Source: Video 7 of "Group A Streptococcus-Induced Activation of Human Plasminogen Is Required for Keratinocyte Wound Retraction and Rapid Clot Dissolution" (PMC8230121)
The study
The authors scratch layers of cultured human HaCaT keratinocytes with a needle, or prepare fibrin clots in a dish, add GAS with or without human plasminogen, and follow them by live imaging. GAS carries a plasminogen-binding M-protein (PAM) and secretes streptokinase, which converts plasminogen to the protease plasmin.

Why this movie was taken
It combines the two models, with a fibrin clot placed at a scratch wound in the keratinocyte layer. Strain AP53R+S- (5 bacteria per host cell, no PAM or streptokinase deletion) and 7 µg/mL plasminogen were added before imaging. Left panel: transmitted light. Right panel: green fluorescence of the same experiment; only the fibrin clot was labelled, with DyLight 488. 60x objective, one image every 10 min for 10 h; the printed clock runs from 0 to 600 min. Scale bars 50 µm.

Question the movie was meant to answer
What happens to the fibrin clot, the keratinocyte layer and the bacteria during infection with plasminogen present, and when does any change occur?

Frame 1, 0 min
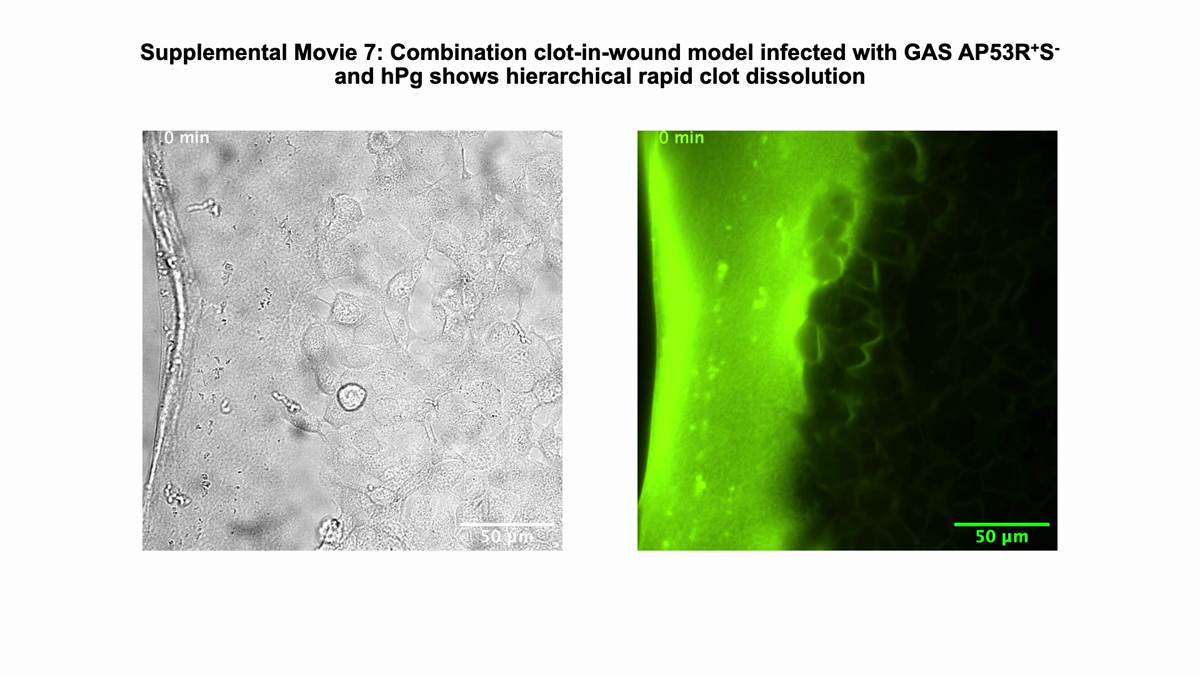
This is a model of an infected, clotted wound. Human keratinocytes form the epithelial sheet, and a fibrin clot, the cross-linked mesh that normally plugs a wound and walls off microbes, lies against its scratched edge. Plasminogen is inert until activated. From other work, GAS streptokinase binds it and opens its active site, and PAM holds plasminogen and plasmin on the bacterial surface, where plasmin is less open to its inhibitor α2-antiplasmin (PMC3701706). Plasmin cuts fibrin into soluble fragments, so loss of the DyLight 488 label would report clot breakdown, though plasmin itself is not imaged. The experiment tests whether the clot or the cell layer fails first, and when.

At 0 min the barrier is intact. Fibrin forms a continuous, finely textured sheet, densest along its free border and where it meets the cells. It wraps the wound-edge keratinocytes, which stand out as unlabelled cell-shaped gaps, and labelled material outlines the contacts between cells just behind them, so fibrin or labelled fibrinogen has probably seeped in there. The keratinocytes are mostly flat and spread in contact, but one smooth, cell-free gap about 50 µm long already lies behind the edge. A few rounded cells may be scratch-damaged or dividing. A handful of short GAS chains already sit on the clot and the cells. Separate compact labelled clumps lie in rows roughly parallel to the wound edge and match dark specks in transmitted light, so they are probably fibrin or debris caught on the scratched dish.

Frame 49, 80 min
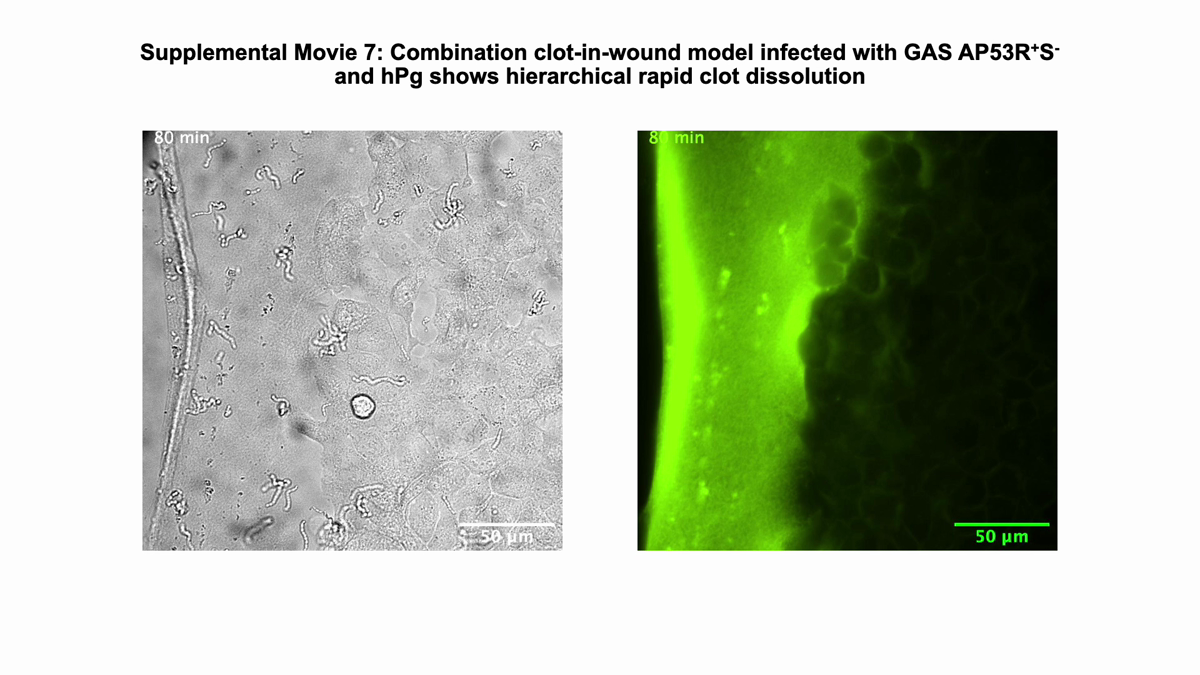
GAS is colonising both the clot and the keratinocyte layer, while both barriers still hold. More chains join the few seen at the start, and they are longer and more numerous by 80 min, probably through settling plus division. Many change place between images, so they are loosely held, but one cluster stays on a wound-edge keratinocyte from about 40 min and enlarges, suggesting adhesion and local growth.

The bulk fibrin remains continuous, losing only a few per cent of its label, and its free border has shifted inward by only a few micrometres, which could be slackening rather than lysis. The thin labelled outlines between the keratinocytes just behind the edge have largely faded, however. Early plasmin could clear this sparse material first, but diffusion of unclotted fibrinogen, bleaching or a focus change could do the same. Streptokinase and plasmin have probably not yet built up enough to open the dense mesh.

Most keratinocytes stay flat and in contact, so the sheet shows no general damage, and the gap behind the edge gains only a small rounded opening at its end. The strongly labelled clumps persist in place while GAS chains move, favouring fixed deposits over bacteria.

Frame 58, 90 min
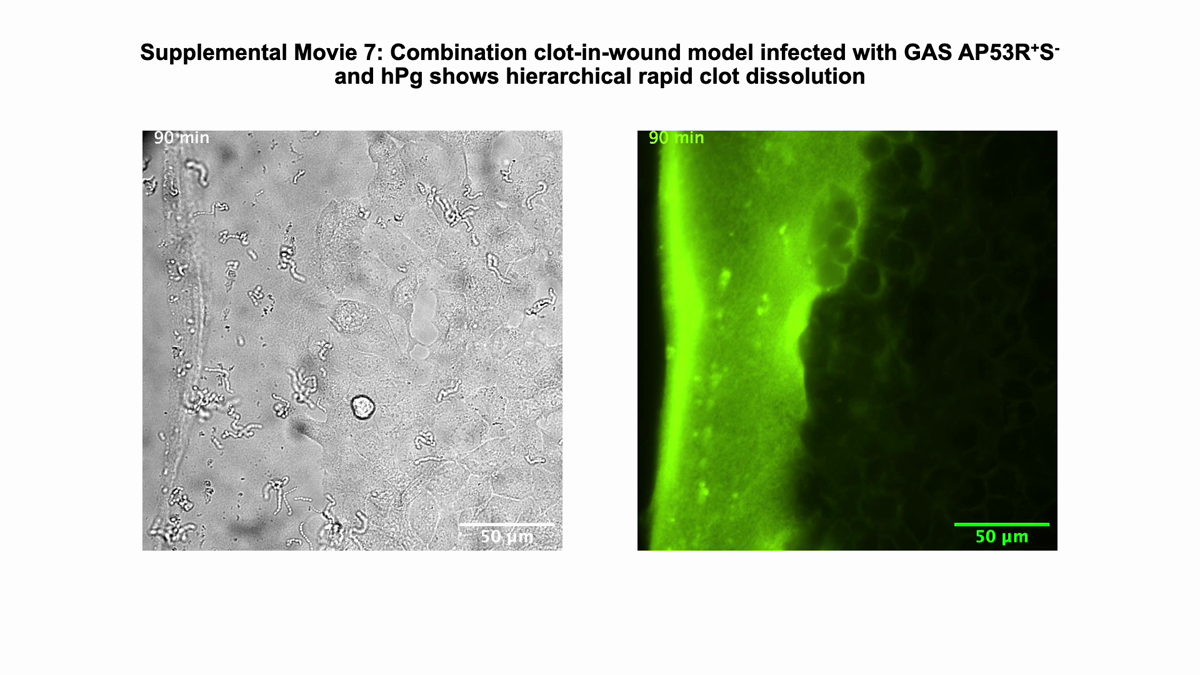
The clot is starting to lose fibrin, most clearly along its free border, while the keratinocyte layer holds. The dense cord of fibrin along that border, sharply refractile at 80 min, is now faint and uneven in transmitted light, although nearby bacteria are still in focus. Its DyLight 488 band has also narrowed and dimmed, and its outer edge has moved slightly inward. This fits plasmin cutting fibrin strands from the exposed surface, but relaxation or tilting of the border could contribute. The clot interior also dims by about a tenth in this single step, after losing no more than about 3% per image before. Bleaching at a steady imaging rate would not accelerate like this, so plasmin has probably begun to thin the mesh throughout. The mesh still spans the wound, and its embedded aggregates have barely moved, so it has not collapsed.

GAS chains now gather in a larger cluster on the border, where they could concentrate plasmin. The cluster I described as adhering to a wound-edge keratinocyte has left it, so that attachment was not firm; a similar cluster now lies nearby. The exposed cell looks intact, and its neighbours remain spread and in contact.

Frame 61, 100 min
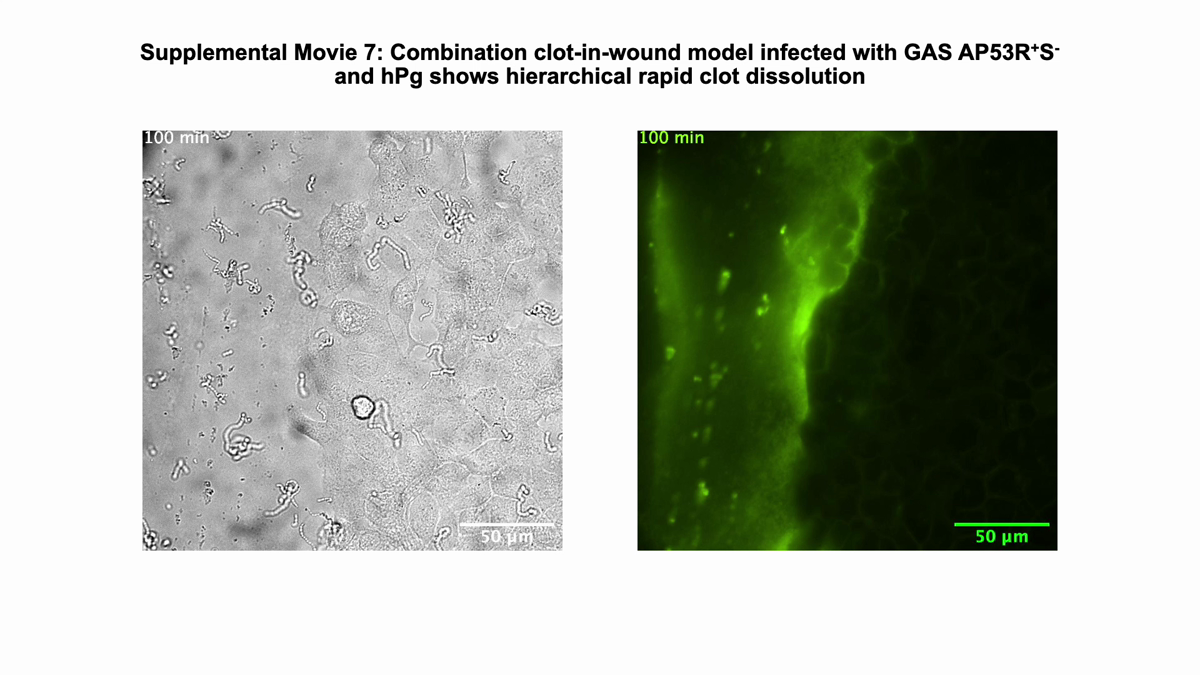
The clot is now dissolving quickly: most of its bulk fibrin disappears within 10 min. The DyLight 488 band at the free border shrinks to a blurred remnant, the interior mesh falls to roughly a third to a half of its label at 90 min, and the border cord is gone in transmitted light. Aggregates keep their label and positions, so bleaching or defocus cannot explain this selective loss, and they are probably anchored to the dish. This supports my reading of early lysis at 90 min.

Such abruptness fits plasmin passing a threshold: cut fibrin exposes C-terminal lysines that bind more plasminogen, a positive feedback known from other work (PMC3891004), and a weakened network can fail suddenly. Fibrin persists best against the wound-edge keratinocytes, perhaps because it is thicker or anchored there; it now partly veils cells that were clear gaps, so remnants may have recoiled onto them.

The GAS cluster on the border has dispersed with its support. The upper wound-edge keratinocytes respond in the same 10 min: the cells that fibrin had wrapped draw in by a few micrometres, their boundaries sharpen and short spikes resembling retraction fibres appear on their free side. Loss of the fibrin they were spread against, or plasmin acting on their adhesions, could cause this, though a thinner fibrin veil also makes their outlines clearer. The rest of the sheet stays flat and joined, so the clot fails first.

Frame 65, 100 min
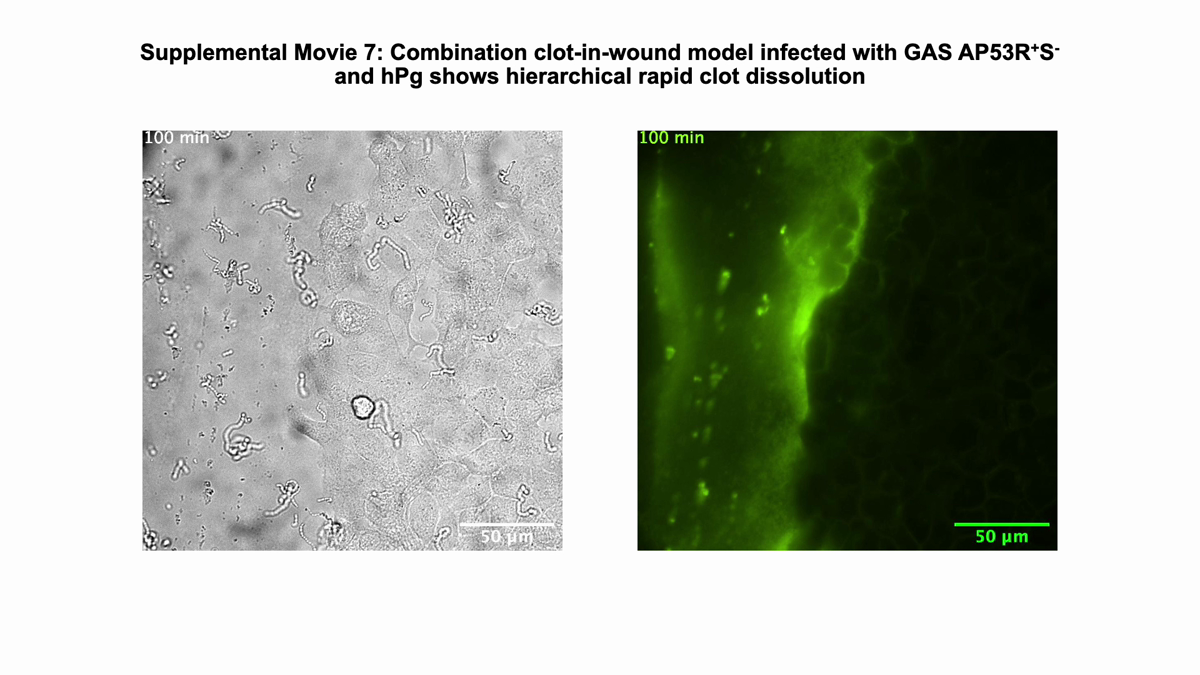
The system has not moved on: the clock still reads 100 min, and every GAS chain, keratinocyte and fibrin remnant is exactly where it was, so this is the same time point held on screen. It cannot show that lysis has paused, and the rate of clot loss can only be judged once the clock reaches 110 min.

The state at 100 min stands as described: the clot is partly dissolved, with residual fibrin along the wound-edge keratinocytes and a blurred remnant at its former free border, beside a cell sheet that is still joined. What remains open is whether plasmin will also clear the fibrin held against the cells, and whether the keratinocytes will stay attached once it is gone.

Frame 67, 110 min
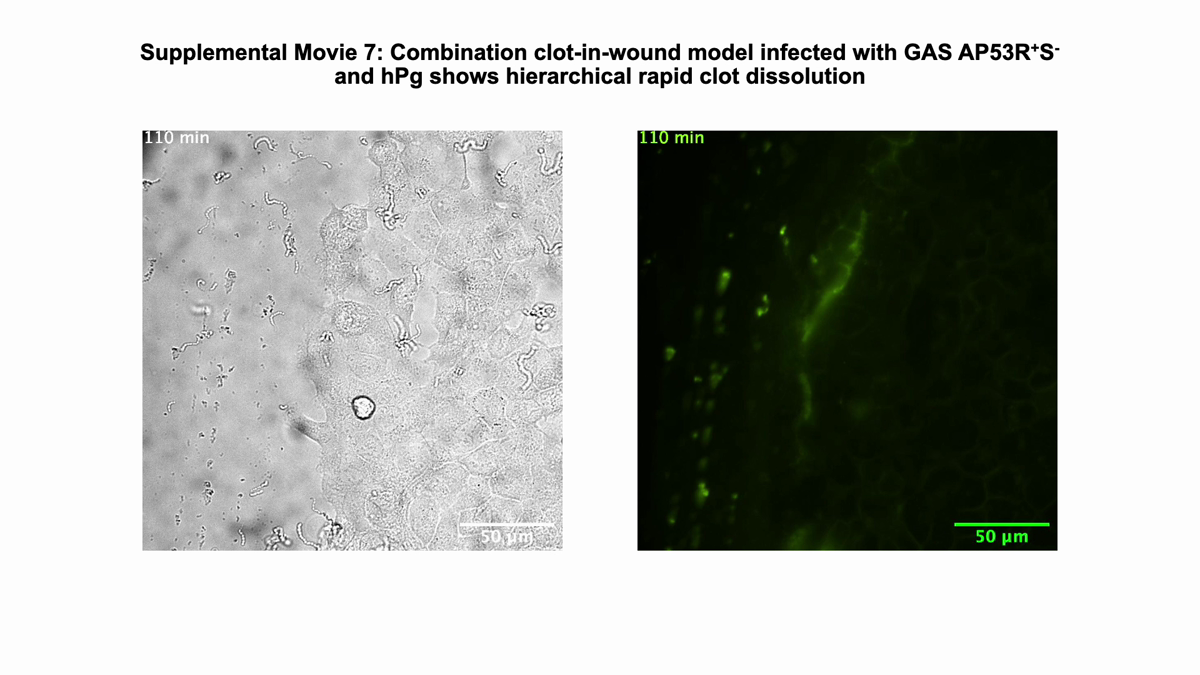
Plasmin has probably now cleared almost all of the bulk clot, so the wound has lost its fibrin barrier about 20 min after loss first became evident at the border. The border remnant and the remaining interior mesh have gone dark, while the aggregates keep their label and positions, again arguing against bleaching. They may be too compact for plasmin to penetrate quickly.

Fibrin against the wound-edge keratinocytes is also being lost, but more slowly: the broad band shrinks to a thin, broken strand that stays in place. The haze over these cells clears and their outlines reappear, so it was fibrin lying over or around them. Anchorage to cells or matrix, or shelter in crevices, could protect this last layer.

The larger GAS clusters over the former clot are mostly gone, leaving smaller chains. Loss of support probably freed them to drift, rather than killing them. The upper edge cells stay compact, with rounded bodies and short spikes, now that little fibrin covers them, so their contraction was not just an effect of the veil. Behind them the sheet is still spread and joined and its margin holds, so clot loss has so far affected only the cells the fibrin had wrapped.

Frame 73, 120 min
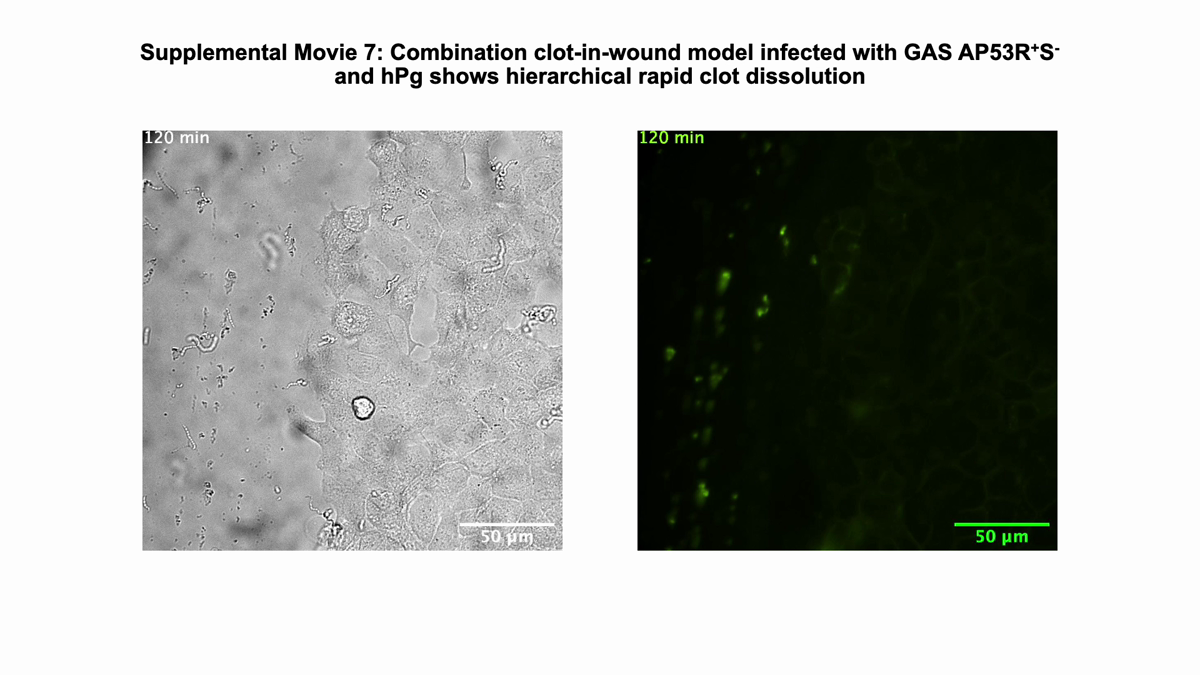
Plasmin has probably now cleared the last clot fibrin held against the wound-edge keratinocytes, so this attachment delayed lysis by only about 10 min. The labelled strand along these cells is gone, leaving a few faint traces around cells at the upper part of the edge. Detachment and drifting away could have removed some of it, but the compact aggregates beside it keep their label and positions, which again rules out bleaching or defocus as the main cause. The clot has thus gone from a continuous mesh to almost nothing in about 40 min.

The upper edge cells remain compact and rounded, yet they neither detach nor pull the sheet back as the last fibrin goes. Most keratinocytes therefore do not need the clot to stay attached, at least at first. The gap behind the edge, open since the start, shows more clearly now that a GAS cluster has left it, and it has not widened. Other chains have also moved or gone, and one floats out of focus over the former clot, so most GAS remain loosely held.

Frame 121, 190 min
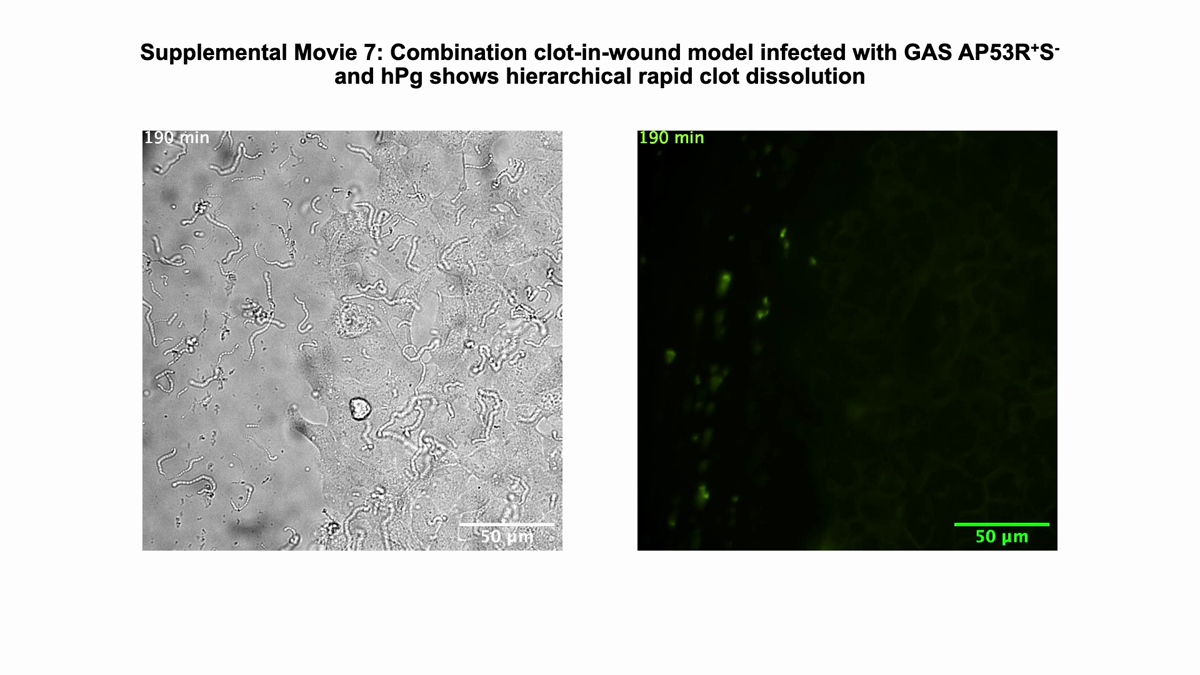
With the clot gone, GAS enters a phase of visible expansion while the keratinocyte sheet still holds. Chain numbers change little until about 160 min, then rise from 170 min, and by 190 min long, often tangled chains lie over the cells and, more sparsely, over the former clot. Longer chains fit continued division without separation. The rise within single 10 min steps is too fast for division alone, so chains growing elsewhere are probably also drifting in and settling. Most still change place between images, so crowding does not yet mean firm adhesion.

The last fibrin traces around the upper edge cells are almost gone by 130 min, completing loss of the cell-associated clot. The compact aggregates keep their places for another hour but dim by about a quarter, through bleaching or slow lysis, so they resist plasmin far better than the mesh.

The sheet's margin has not retreated, and the small gap behind it has not clearly widened. The upper edge cells stay compact, and one edge keratinocyte has become domed and coarsely granular, an early sign of stress in single cells. At least an hour after bulk clot loss, neither plasmin nor the growing GAS load has visibly detached the keratinocytes, whose adhesions are probably less plasmin-sensitive than fibrin.

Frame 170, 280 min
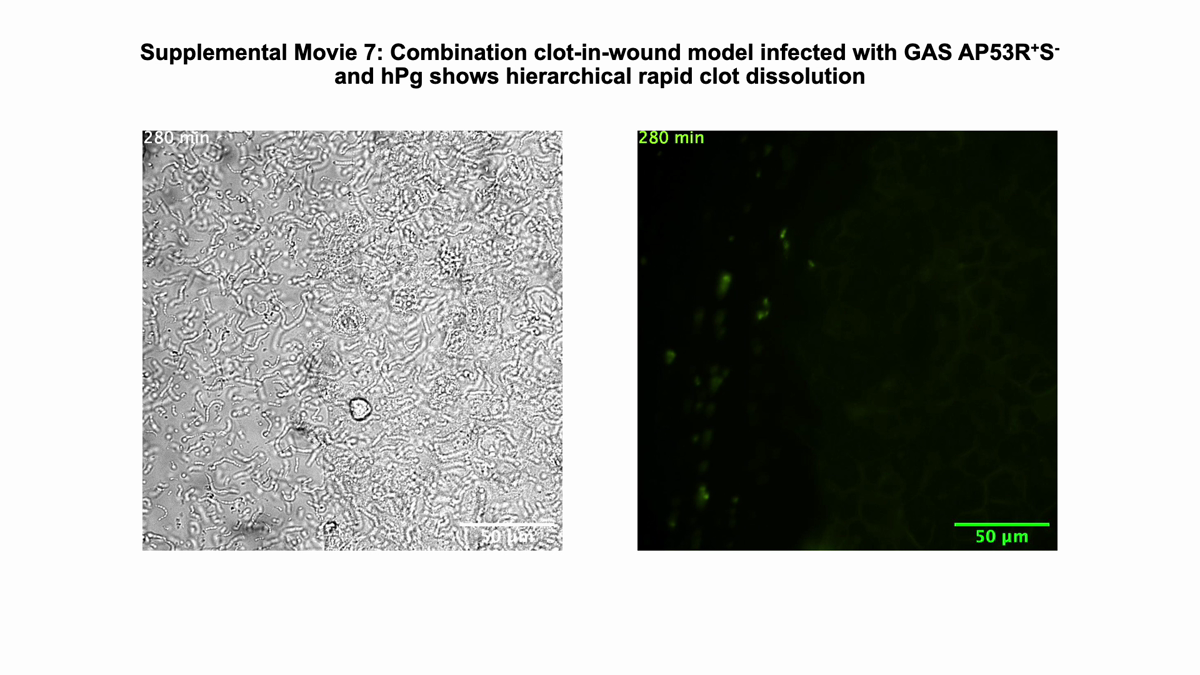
GAS now overgrows the wound, and the first clear keratinocyte injury appears at the edge. Chains multiply to 260 min, then become so dense by 280 min that they nearly carpet the keratinocytes, with more open space over the former clot. Continued division in nutrient-rich medium could drive most of this, with chains settling from the fluid adding to it. The bias toward the cells could reflect binding to their surface or matrix.

The granular wound-edge keratinocyte pushes out smooth, rounded blebs on both sides of its body from about 210 to 220 min, and they are large by 230 to 250 min. A cell beside the gap turns rounded and coarsely granular by 250 min. Blebbing fits membrane damage by bacterial toxins or weakened cortex attachment, and plasmin could contribute; neither is reported here. Many chains still shift, but one beaded cluster stays over the same part of the sheet from about 200 min. It could be a microcolony held on a host cell, or a blebbing cell body.

The sheet's margin is recognisable until 260 min without clear retreat, and faint cell outlines persist in fluorescence at 280 min, so the sheet is still attached. Bacteria now hide much of its fine state. The fibrin aggregates still resist lysis.

